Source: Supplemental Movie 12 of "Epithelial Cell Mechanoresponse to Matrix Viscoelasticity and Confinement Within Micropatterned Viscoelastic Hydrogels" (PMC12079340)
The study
The authors make polyacrylamide hydrogels whose stiffness and stress relaxation can be set separately, coat them with fibronectin, and test how single MCF-10A human breast epithelial cells spread, adhere and migrate on them.

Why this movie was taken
It is one of four live actin movies, one per gel type (soft or stiff, elastic or viscoelastic). According to its number in the movie list, this one is the soft viscoelastic gel (Young's modulus about 0.3 kPa); nothing printed in the frames confirms the gel type. A single MCF-10A cell on an unpatterned gel is labelled with the live dye SPY555-FastAct (shown in grey), which marks fast-polymerizing actin filaments. Single-panel confocal fluorescence, 40x objective. Images were acquired once per second for 2 min; the printed clock (mm:ss) runs from 00:00 to 01:55 and this file has 34 frames, so roughly 3.5 s per frame. Scale bar 10 µm.

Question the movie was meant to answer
How does actin move in a cell on this gel, particularly near the cell edge, over about two minutes?

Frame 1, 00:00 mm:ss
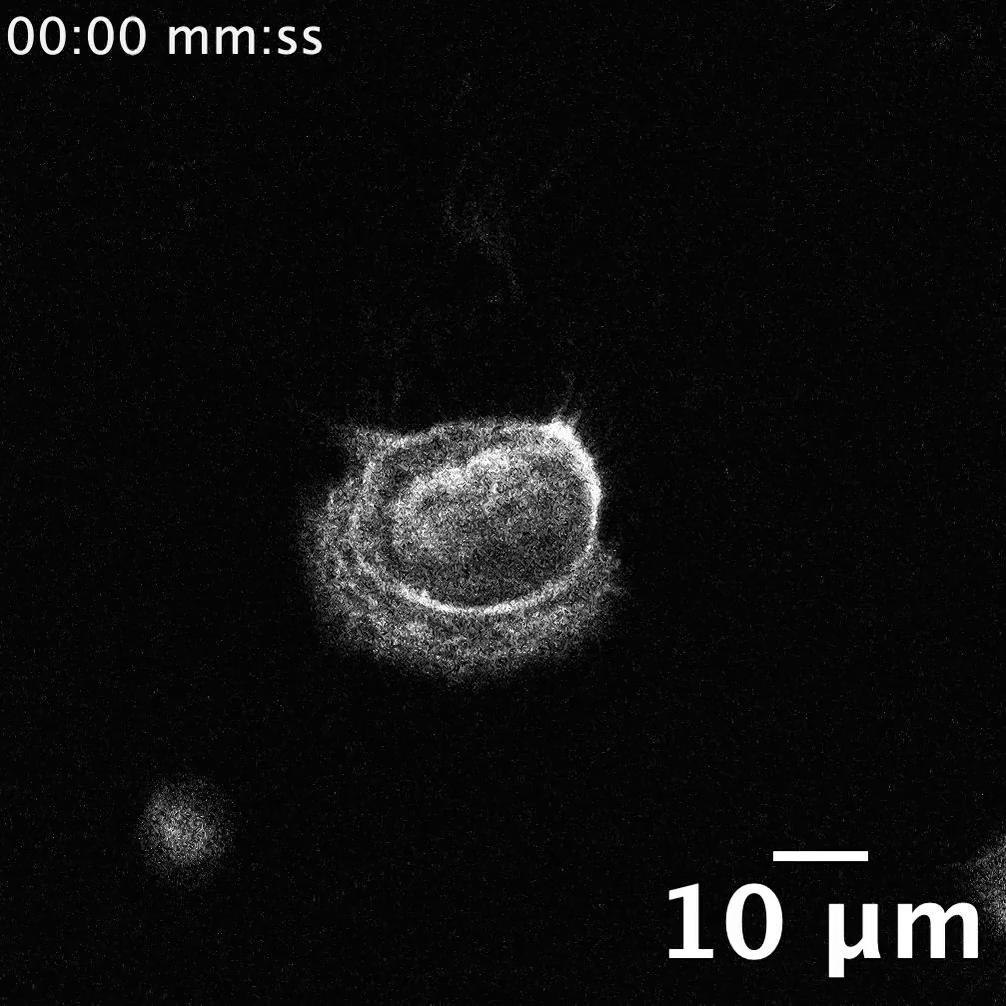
A single MCF-10A epithelial cell sits on a fibronectin-coated gel, listed as soft and viscoelastic, with its filamentous actin reported by SPY555-FastAct. In spreading cells generally, Arp2/3 and formins assemble actin at the edge, pushing the membrane outward, while myosin II and membrane tension drive the network rearward. Integrin adhesions act as a clutch, converting that flow into traction. Softness usually limits how far adhesions and stress fibres mature, but stress relaxation need not add to this: in mesenchymal stem cells on soft gels it increased spreading and clutch engagement [PMC12528374]. The movie asks how edge actin moves under these conditions within two minutes.

The cell is already polarized and only modestly spread, about 34 µm across. A broad, actin-rich lamella fans out along one side, reaching roughly 7 µm beyond the cell body, with faint curved bands parallel to its edge that may be transverse arcs or ruffles. A dense actin ring encloses the rounded cell body, probably contractile cortex or arcs piled up at the lamella's base; no straight stress fibres are evident. The opposite side lacks a lamella and instead has pointed, actin-rich corners with thin fibres, and faint strands lie farther out. These look like retraction fibres and a trail, suggesting this is the rear, though one frame cannot show direction. The brighter inner zone is probably perinuclear or dorsal actin.

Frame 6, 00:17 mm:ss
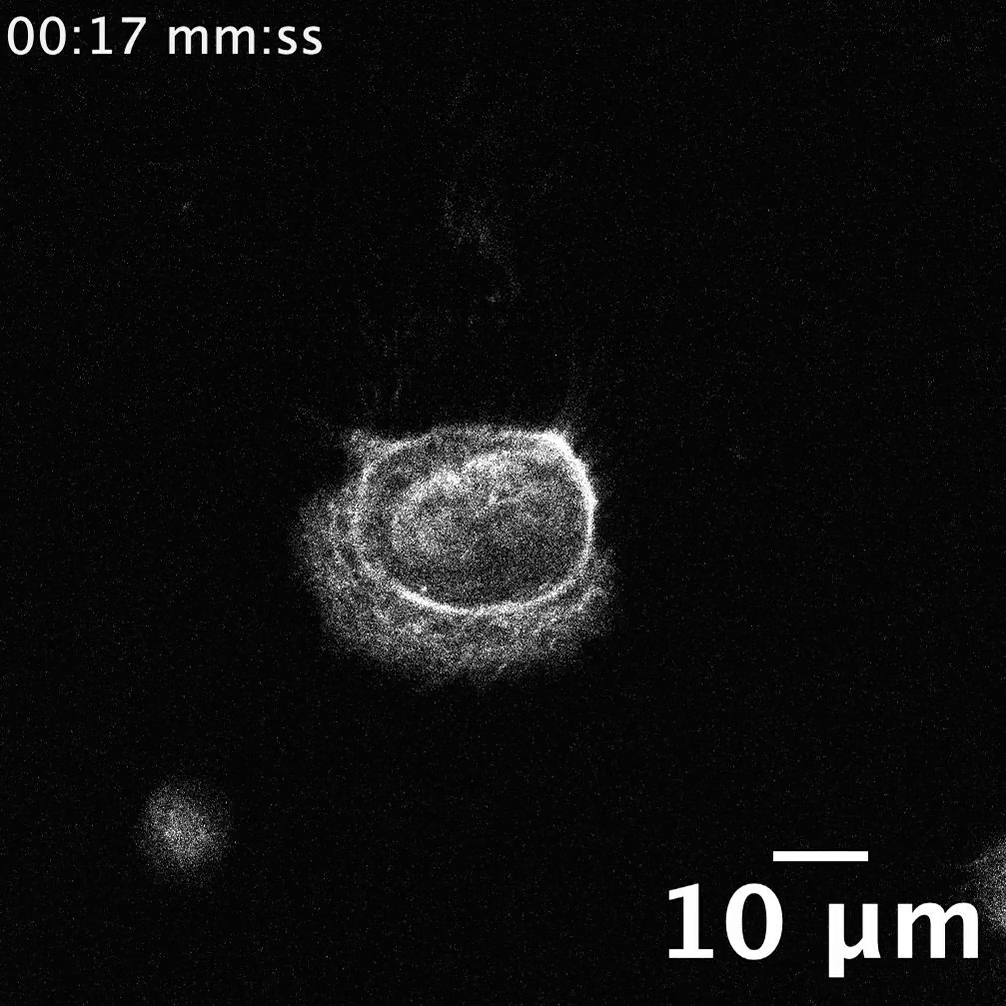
The cell is pulling in its rear while actin in its lamella streams inward and the front edge holds its place. The rear edge opposite the lamella has moved about 0.4 µm toward the cell body; the corner away from the lamella has given way by about 1 µm, while the lamella-side corner has barely moved. The trail strands farthest back stayed put, so this is not stage drift. Thin actin fibres now stand out more clearly, especially behind the yielding corner, which supports the earlier reading of retraction fibres: the membrane withdraws but stays tethered where it still adheres. Actomyosin contraction of the cortex is the likely driver, although myosin is not labelled.

The lamella's bands and mesh drift toward the ring while the edge stays where it is, so this is retrograde flow: roughly 3 µm/min along the front and the flank away from the lamella-side corner, nearer 1 µm/min in the flank beside that corner. With a nearly stationary front, actin assembly at the edge must be about matching the inward flow. The slower flank creeps outward by about 0.3 µm and the opposite one recedes by a similar amount. The ring's front arc stays in place as the rear closes in, so the cell body shortens slightly rather than moving forward as a unit.

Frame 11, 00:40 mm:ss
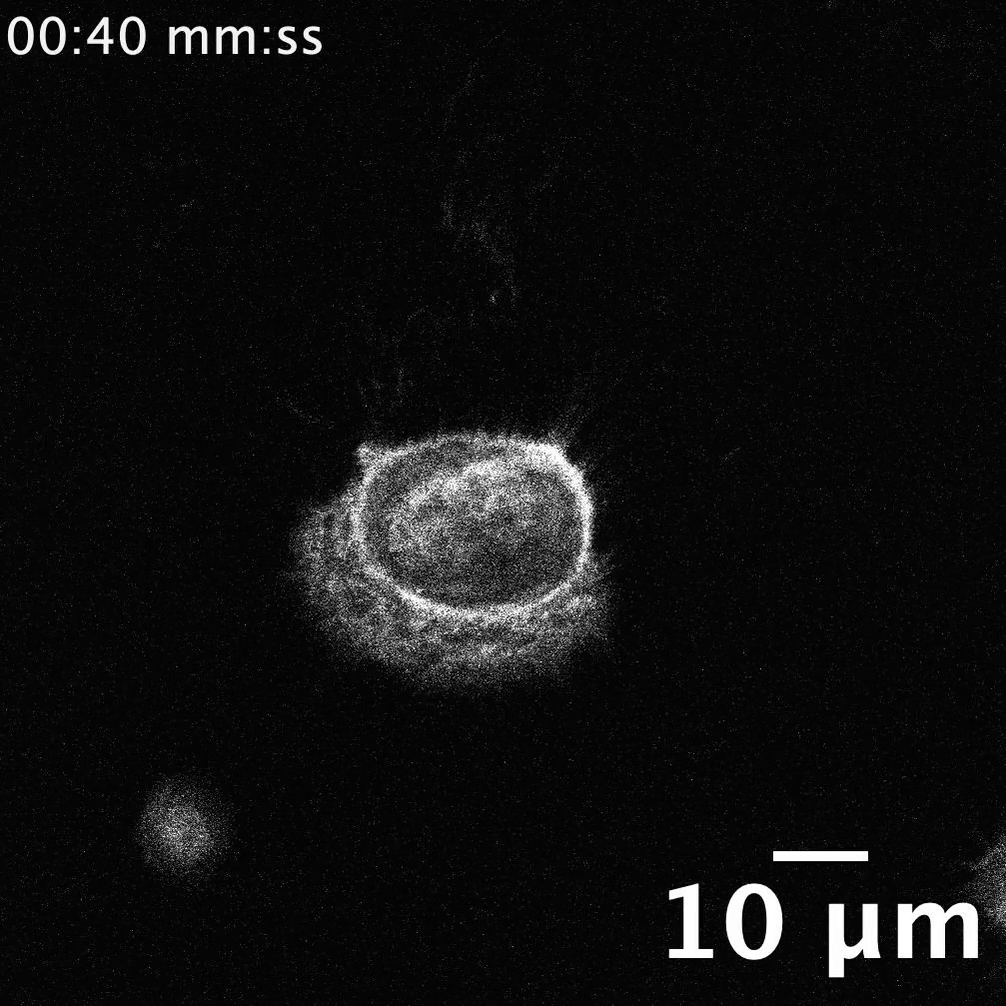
The cell keeps drawing in its rear, and its lamella now starts to gain ground while its actin continues to flow inward. The middle of the rear edge recedes by roughly 0.8 µm in 23 s, the lamella-side corner by about 1.7 µm, shrinking to a small peak, and the opposite corner by about 1.2 µm, so the rear becomes rounder. Corners yielding faster than the edge between them suggests that their adhesions are slipping or peeling under cortical tension.

The gel seems to be relaxing behind that lamella-side corner. The strands left on it just behind the cell have slid away from the cell by about 0.6 µm, while strands farther back have hardly moved. A substrate stretched toward the cell by traction would spring back in this graded way as the corner lets go, although no beads report gel strain here.

The front edge advances about 0.6 µm and the flank below the lamella-side corner about 0.8 µm, although the margin joining that flank to the corner is drawn in. Bands parallel to the edge, perhaps transverse arcs, move inward at nearly 2 µm/min along the front, so assembly must now exceed the flow. The ring's front arc shifts toward the lamella by a few tenths of a micron and looks broader, perhaps as incoming lamellar actin merges with it, though a slight focus change could also blur it.

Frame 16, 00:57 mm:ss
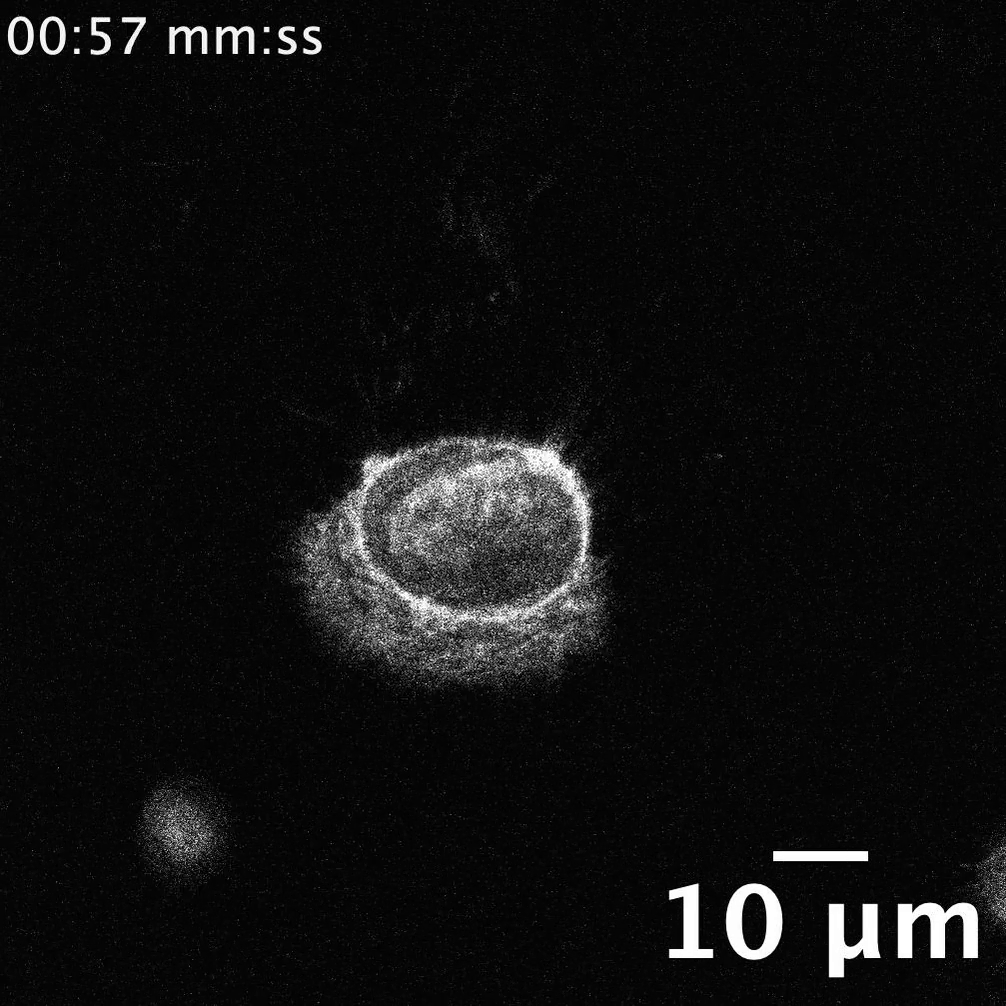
The cell body follows its rear while the lamella edges forward. The middle of the rear draws in by about 0.5 µm, the ring's front arc shifts up to about 0.3 µm toward the lamella, and the front edge gains roughly 0.3 µm. Rear contraction could be pushing the contents forward, or lamellar adhesions pulling them; a slight focus change could account for part of the ring's shift.

The lamella-side corner yields most, by about 1.4 µm, and turns from a small peak into a blunt, actin-rich bump. Its withdrawal is steady, close to 0.08 µm/s with no jump, which favours adhesions slipping or peeling one after another over a single tether snapping. The strands on the gel just behind this corner have now moved away from the cell by nearly 1 µm since the start, in step with its withdrawal, so the gel is probably recoiling gradually as traction is unloaded. The opposite corner slows, giving only about 0.4 µm, and keeps its fibres, so it is probably better anchored for the moment.

The lamella's actin still flows toward the ring, at about 1-1.5 µm/min, slower than at the start. Slower inward flow together with an advancing edge would fit a better engaged clutch, but neither adhesions nor traction is labelled.

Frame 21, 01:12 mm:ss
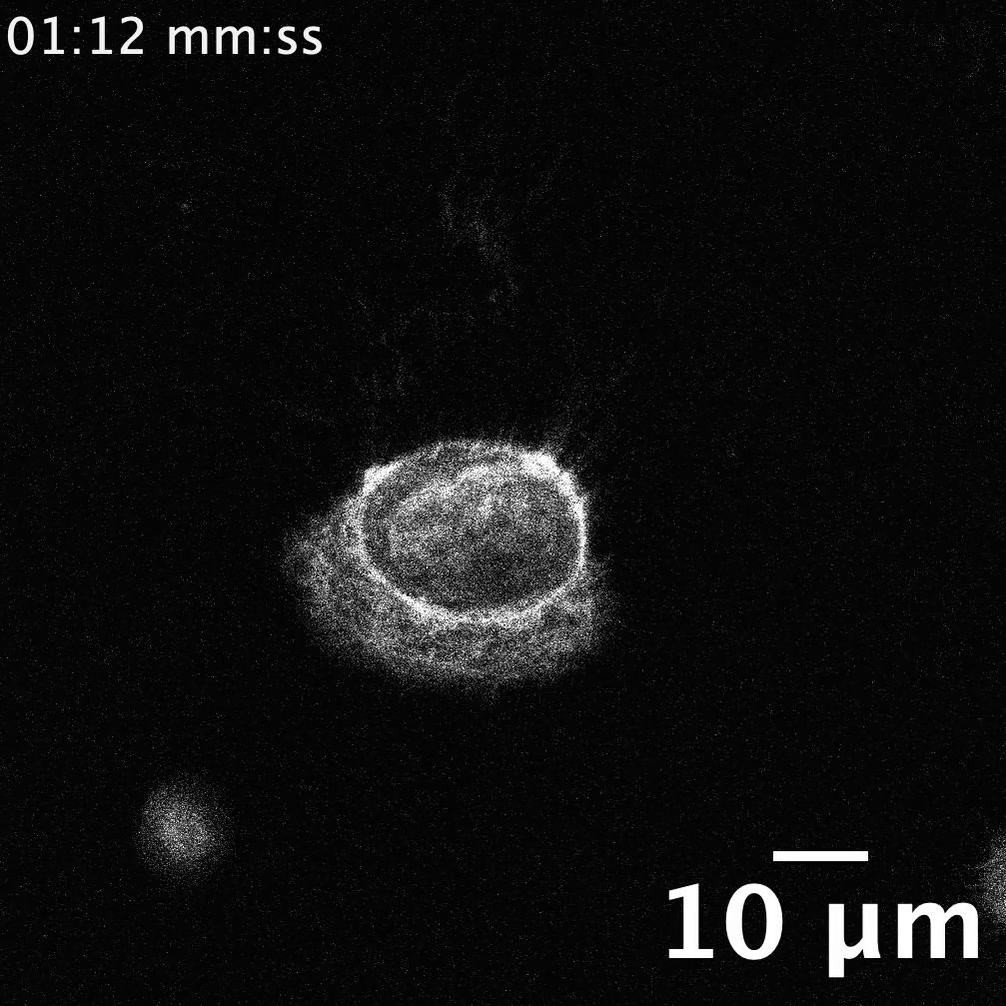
The corner opposite the lamella-side one gives way again after its pause, drawing in by roughly 0.6 µm and rounding into a thick, actin-rich shoulder, while fine fibres persist behind it. The lamella-side corner withdraws by a further 1.2 µm, still steadily. Both probably yield by adhesions slipping or peeling one by one while thin membrane tethers remain. Actin gathering at both blunted corners fits cortex compacting as the membrane shortens, although added membrane folding there could look similar. Strands on the gel just behind the lamella-side corner sit about 1 µm farther from the cell than at the start, as expected if the gel keeps recoiling as that corner unloads.

The front edge pauses, gaining about 0.1 µm, while lamellar actin flows inward at roughly 2 µm/min, so assembly at the edge and rearward flow are nearly balanced here. The flank away from the lamella-side corner gains about 0.3 µm; the other flank moves outward slightly at its tip, while the margin linking it to the corner is pulled in. The middle of the front sends out only a slight, fuzzy projection.

The mid-rear edge and the ring's front arc both creep toward the lamella by about 0.3 µm, consistent with slow body translocation.

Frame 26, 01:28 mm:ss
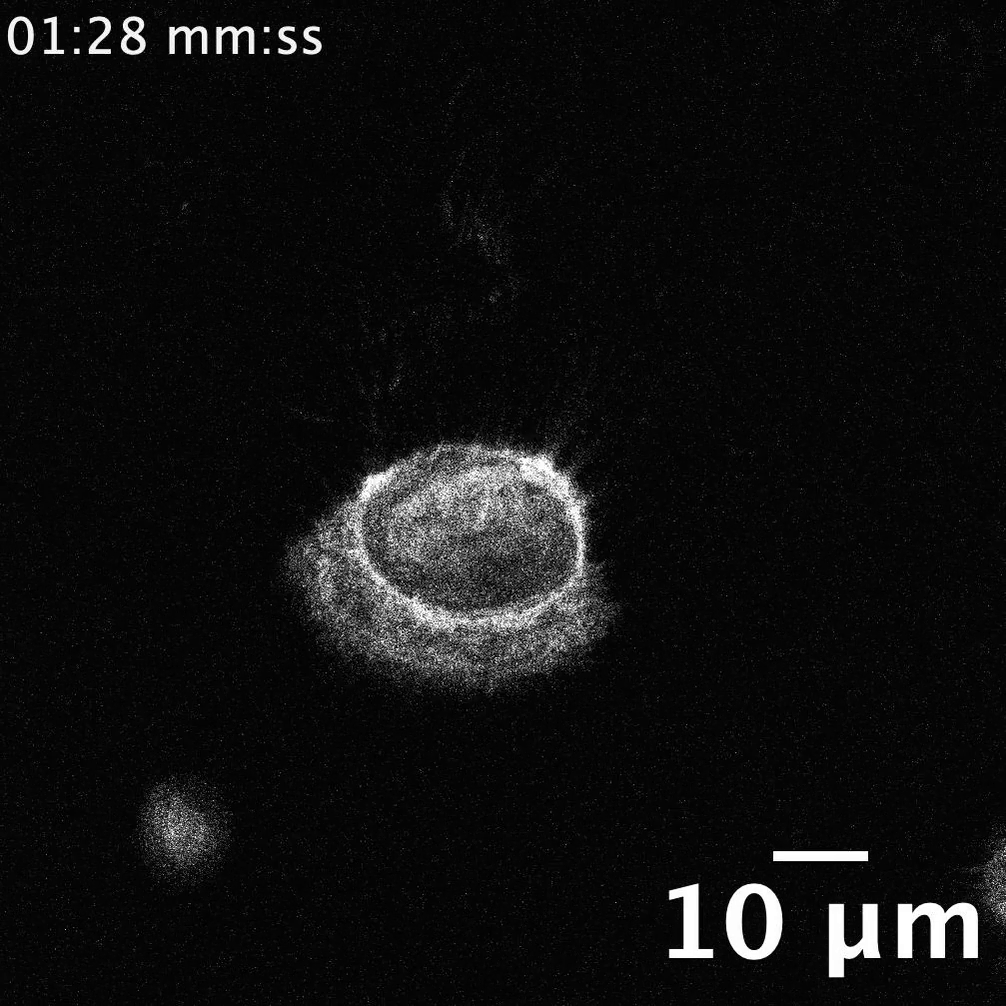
The cell is still reeling in its rear, and neither corner shows an abrupt release. The lamella-side corner has slowed, settling by about 0.9 µm and flattening further, and the opposite corner draws in by a few tenths of a micron to just under 1 µm. The mid-rear edge advances by about 0.4 µm and the ring's front arc by about 0.2 µm. Fine fibres still extend behind the rear, so the membrane is probably sliding past residual tethers. The nearest strands on the gel keep edging away from the cell, now about 1.4 µm from where they began, while distant ones have hardly moved.

Inside the ring, the curved actin band that bounded the inner zone on its rear side has gradually lost definition and merges into a diffuse mesh. This is probably dorsal or perinuclear actin remodelling as the body shortens, though a small focus shift could do the same.

The front edge gains only about 0.1-0.2 µm while its bands move inward at about 2 µm/min, so new actin is being assembled almost as fast as it is carried back. In the flank beside the lamella-side corner, a band parallel to the edge persists from 01:17 to 01:28 and drifts inward by about 0.3 µm. Flow is slower there, but not absent.

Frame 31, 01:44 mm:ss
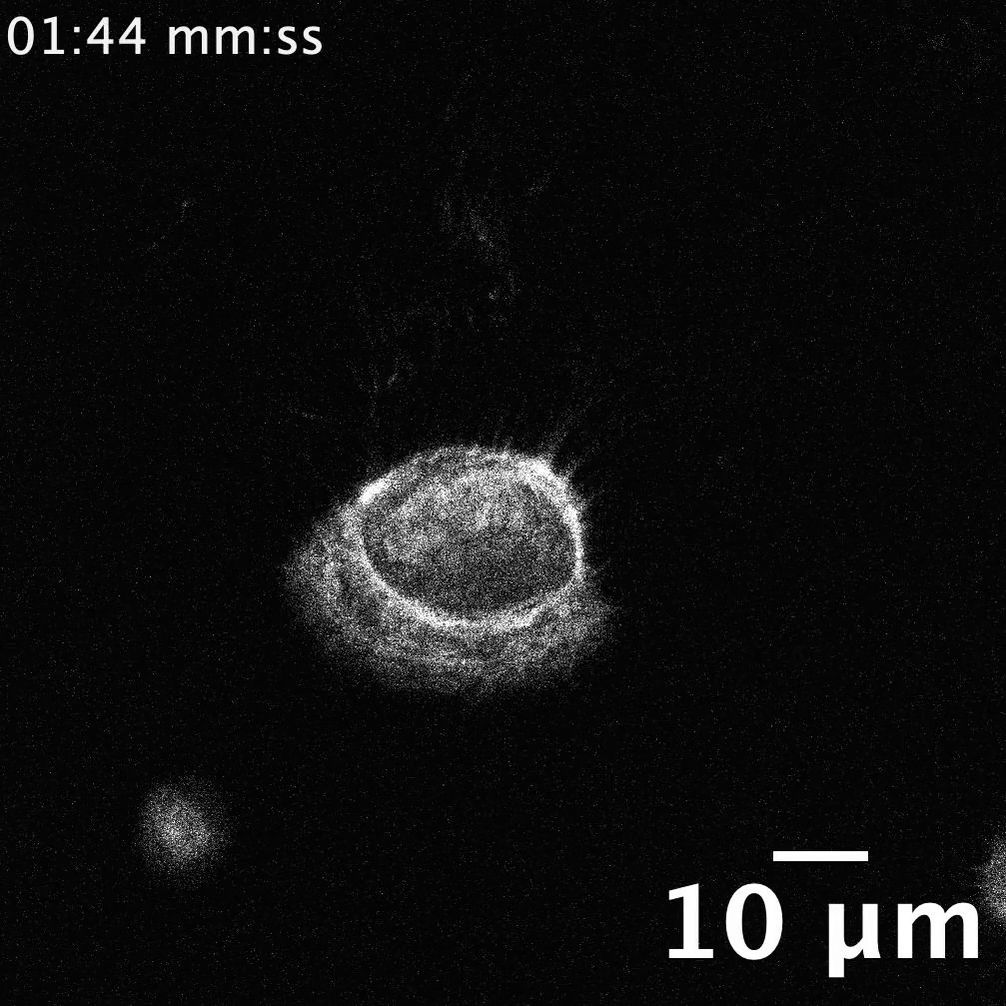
The rear keeps retracting at an unchanged slow pace while its outline smooths. The rear edge moves in by another 0.2-0.5 µm along its length, much as in the previous interval. The lamella-side corner has slowed most, giving only about 0.4 µm as it flattens into an actin-rich stretch that runs almost straight into the neighbouring lamella margin, which draws in by about 0.6 µm. Cortical tension is probably pulling this side taut now that most of its anchorage has gone. The strands on the gel behind it have moved about 1.7 µm away from the cell since the start.

At the opposite corner, the compact actin patch spreads into a band along the cortex, while two or three fibres behind it stand out more sharply. These are probably retraction fibres still holding this corner, although a small focus shift could also sharpen them.

The front advances again slightly, by up to about 0.4 µm, and the ring's front arc by about 0.3 µm or a little more. Bands parallel to the edge are more distinct, and across the interval they move inward at just under 2 µm/min. Over the six seconds from 01:38 to 01:44 that amounts to only about 0.2 µm, so a band near the front seems to stand still.

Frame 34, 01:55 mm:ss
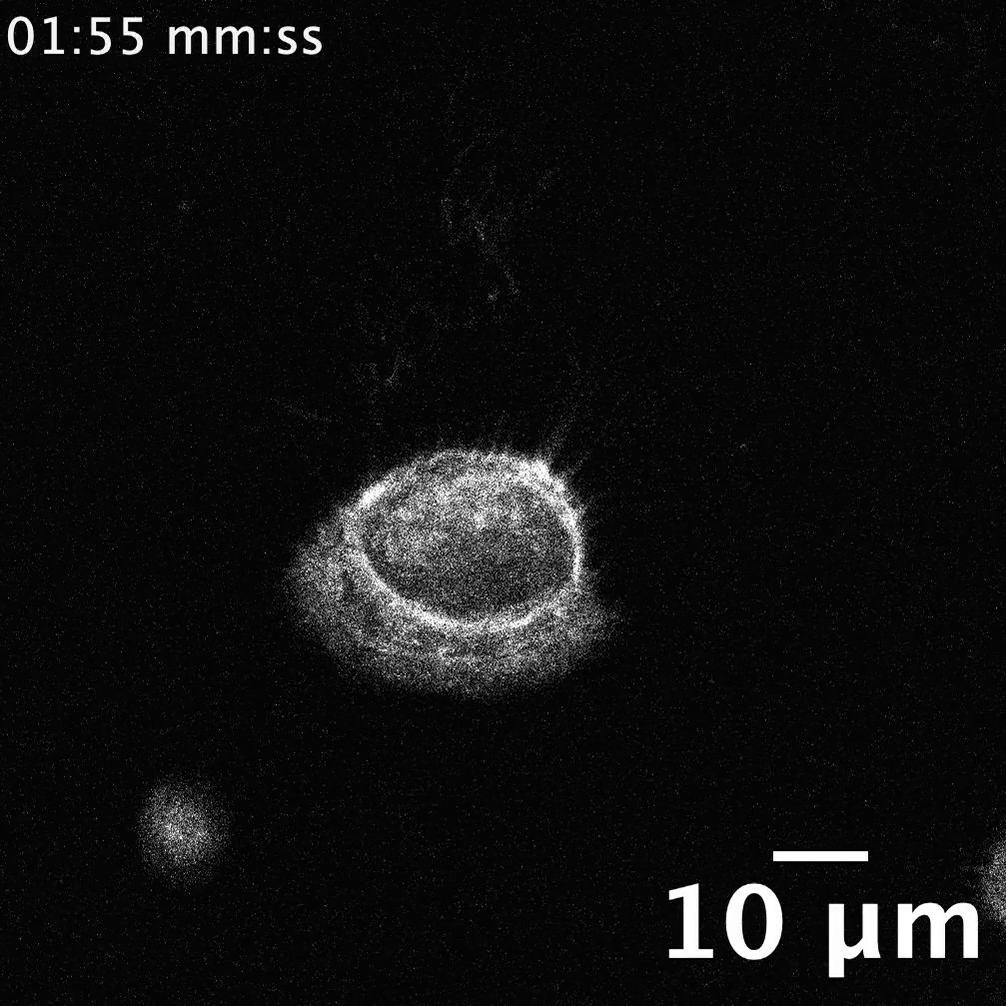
The cell is still retracting when the movie ends: the mid-rear edge draws in by another 0.2-0.3 µm in 11 s, at its earlier pace. At the fibre-bearing corner, cortical actin condenses from a band into a small bright peak just where the fibres join it. This suggests that the fibres still resist the withdrawing membrane and concentrate cortical tension there. The trail strands also sharpen, so part of the fibres' clarity may come from a small focus shift.

The ring's front arc and the front edge move little, and the flank beside the lamella-side corner gains about 0.3 µm. Bands near the front continue inward at nearly 2 µm/min. An actin-poor slit in that flank shifts by only a few tenths of a micron, so it looks almost fixed over 11 s although the network there is also flowing, at about 1.5 µm/min.

Over two minutes, this cell drew in its rear by about 3 µm while its front advanced about 1.5 µm and its body followed by a similar amount, so it crept forward while shortening. Lamellar actin flowed rearward throughout. Strands on the gel just behind the lamella-side corner ended about 1.8 µm farther from the cell than they began, while those farthest back shifted only about 0.2 µm, suggesting that the gel recoiled as that corner released it.

